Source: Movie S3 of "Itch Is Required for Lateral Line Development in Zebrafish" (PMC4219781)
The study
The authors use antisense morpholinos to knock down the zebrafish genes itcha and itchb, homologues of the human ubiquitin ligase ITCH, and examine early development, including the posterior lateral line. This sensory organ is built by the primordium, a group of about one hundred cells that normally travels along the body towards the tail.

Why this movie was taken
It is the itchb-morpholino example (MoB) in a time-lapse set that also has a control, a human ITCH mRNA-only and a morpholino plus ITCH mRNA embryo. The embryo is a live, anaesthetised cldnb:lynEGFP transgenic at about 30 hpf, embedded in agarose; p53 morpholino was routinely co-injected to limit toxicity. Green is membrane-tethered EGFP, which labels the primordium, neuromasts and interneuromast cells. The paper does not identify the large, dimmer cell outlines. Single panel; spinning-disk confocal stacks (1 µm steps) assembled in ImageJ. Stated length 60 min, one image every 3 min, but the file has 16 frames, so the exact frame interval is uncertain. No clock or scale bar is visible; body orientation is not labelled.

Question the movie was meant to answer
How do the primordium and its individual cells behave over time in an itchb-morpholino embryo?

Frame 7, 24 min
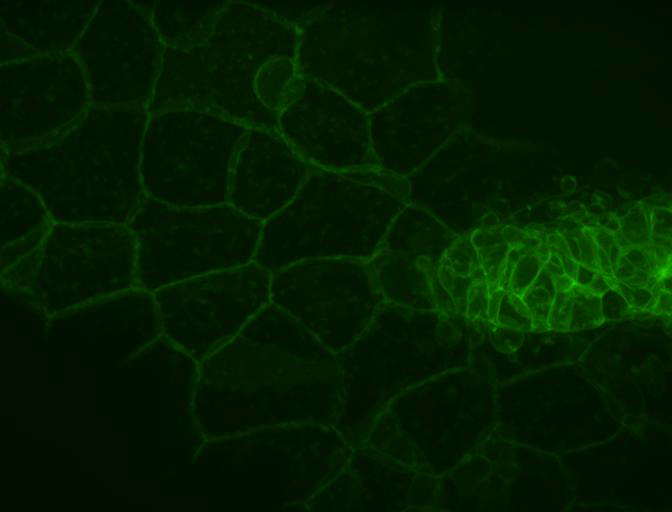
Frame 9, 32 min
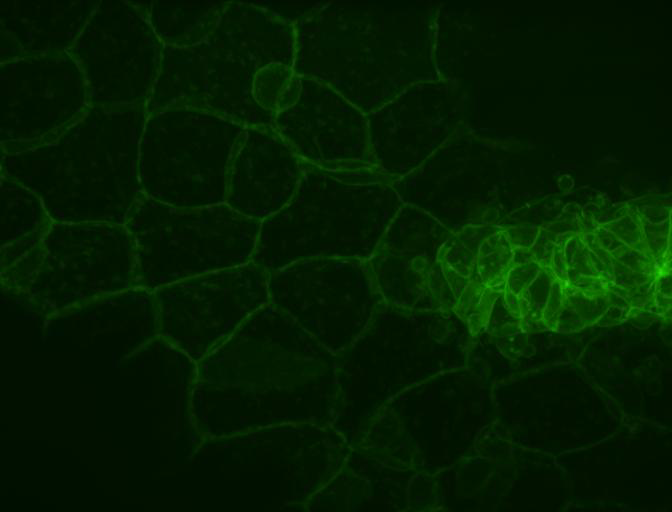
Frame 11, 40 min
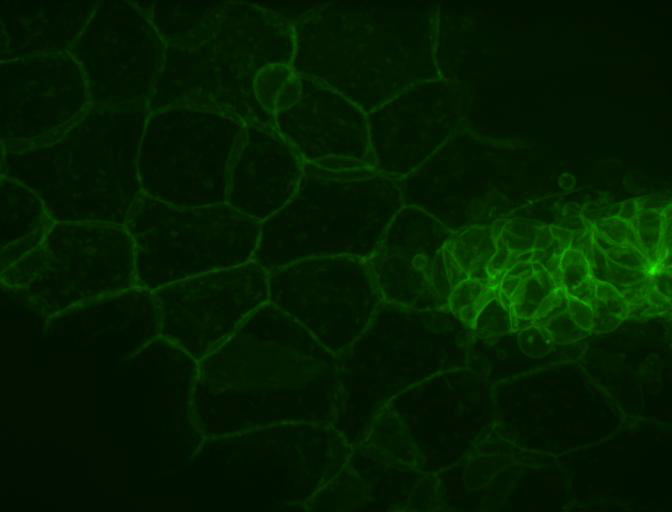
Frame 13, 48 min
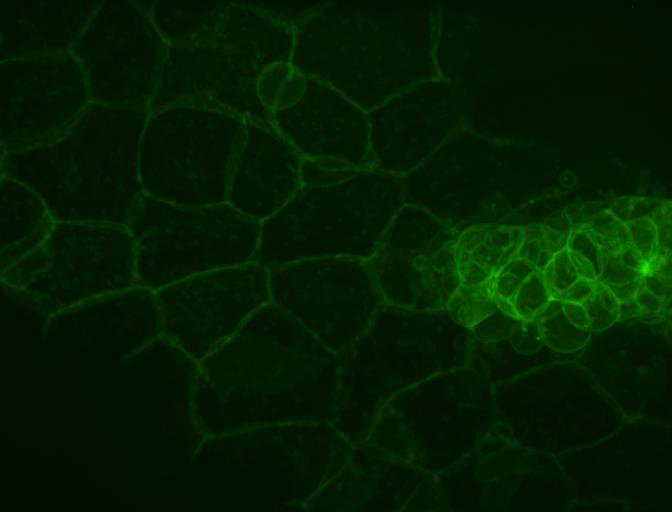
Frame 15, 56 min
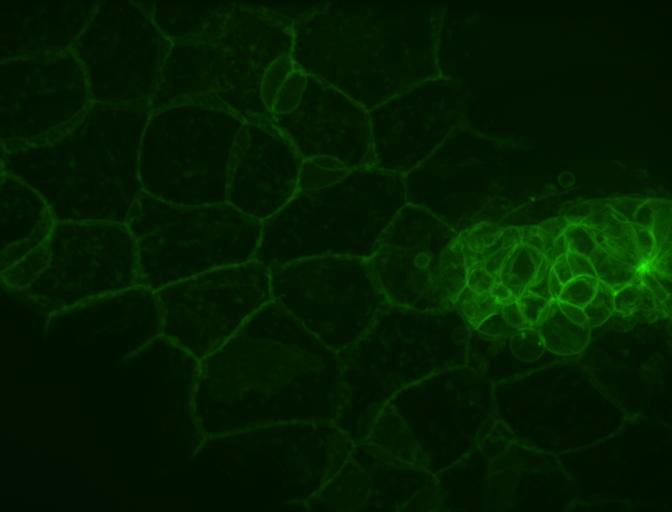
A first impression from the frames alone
The visible tissue shortens from both sides: the end recoils while the rosette behind it moves toward it. Seen: against nearly still skin borders, the main rosette focus moves toward the end from about frame 8 to frame 13, then almost stops. Over the same period the dense cells of the end fall back by less than a primordium-cell width, most clearly after frame 11. The stretch between them therefore shrinks from both sides. A primordium that has only lost directional drive should sit still or jitter, so opposed movement is unexpected. Inference: rear cells keep pushing or creeping against a front with no grip, or the cohort contracts as a whole after losing front traction. Both put the deficit at the front rather than in motility generally. Apical tilt or projection depth could shift the focus without moving cell bodies.

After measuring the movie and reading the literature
Rear creeps up on a stalled front
In the one itchb-knockdown fish embryo filmed, the back of a travelling cell group creeps forward while its front stalls and later slips back a little, so the visible part gets shorter; backward front motion was not seen in the three comparison movies, but the cause was not tested.

First, what could not be shown. There is one morphant movie, so repetition is untestable; a projection gives no 3D tracks or forces, so the cause is untested. And length alone does not mark the morphant: measured at a low threshold, the rescue also shortens (212 to 175 px), although its edge is noisy and its cell flow says otherwise.

What is seen? Normally the primordium travels as one body. In this itchb morphant the rear moves forward in 14 of 15 intervals and closes on the front in 14 of 15, at 2.47 +/- 0.29 px per frame over frames 8-16. The main focus moves 19 px in frames 8-13, then almost stops. Edge-to-focus length falls 10-18% from frame 8 to 16, depending on the edge used. The front edge falls back late at every threshold, and fluorescence leaves the front strip while rising behind it. Skin drift and bleaching do not explain this.

Shortening 'from both sides at once' is only partly right. The ends move in opposite directions in 5 of 15 intervals, only one of them within the reader's frames 8-13. The clear retreat follows the rear's advance, and net displacement of the dense edge over the whole movie is near zero. The front also swirls: upper cells move back while lower ones move forward. In control, mRNA and rescue, opposed motion occurs in 0 of 45 intervals, though the mRNA movie has mild closing in 9 of 15.

The simplest account is a moving rear meeting a stalled front, with bulging below. Two rear foci keep nearly the same spacing (85 to 90 px, via 99), which speaks against contraction of the whole cohort. But a push cannot drive a front backward; rounding or tumbling of front cells probably contributes. Fig. 5 shows cxcr4b throughout morphant primordia, compatible with an active rear, but lef1 remains in front, so a front-only defect is not established. Toxicity is possible, yet Fig. S1 places death mainly in the trailing end.

The paper already describes leading cells moving 'around and back', while plotting only tip speed. PMC13405218 describes concertina compression when leading cells slow, and PMC11459259 backward movement after stalling. This is a single example, in a new genetic setting, of known behaviour. Several morphants or mutants in 3D would show whether front retreat is typical.

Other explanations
1. Whole-cohort contraction (about 15%). For: both ends approach late. Against: no net shortening between the two rear foci (85 to 90 px), though their spacing varied and narrowed 99 to 90 late.

2. Front cells rounding, tumbling or contracting locally (likely contributor to the late phase; about 15% as the whole account). For: ballooning cells, swirl, authors' 'around and back'. Against: the rear advances before the front clearly retreats.

3. Apical tilt or rolling in projection (about 10%). Against: patches at three heights behind the front mostly move forward. Not excluded without 3D; in frames 13-16 the upper rear patches did not move forward (+0.2).

4. Toxicity or dying tissue (about 10%; may coexist). For: debris; Fig. S1 shows death in morphants without p53 MO. Against: Fig. S1 death is mainly at the trailing end, which here keeps moving; the single rescue embryo advances.

5. Drift, bleaching or threshold alone (<5%). Against: checks.

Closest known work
Nearest: PMC13405218 (passages opened; preprint PMC12190344 seen in search only). Altered cxcl12a slows leading cells while trailing cells continue, giving 'concertina-like compression'; fusion of rosettes in 10/10 overexpression and 2/8 morpholino primordia; PIV and length measured. Same: slow front, advancing rear, shortening. Left as new: itchb morphant, no fusion of the two rear foci, and late front retreat (not in the passages I read).

PMC11459259 (passages opened): eya1-deficient primordia stall and sometimes U-turn and move back. Same: stall, backward motion. Differs: reversal of the primordium, not opposed motion within it.

PMC7688310 (passages opened): skin removal stops migration, causes blebs and a taller primordium. Differs: skin intact here.

PMC1847803: search abstract only.

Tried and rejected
A combined segmentation and dense-flow script returned no output; replaced by block matching, validated on a synthetic compression. Leftmost mask pixel was rejected for MoB, since a dim vesicle at x about 413 anchors it until frame 14. Area and width were not used because tissue enters the view. Row-wise and column-mean edges are noisy in control and rescue, so the direct length test is inconclusive there and in the rescue goes against specificity. An earlier wording, that the rear moves as a rigid block and that control and rescue do not shorten, was narrowed after a check. Files e020 and e033 are only symbol images.

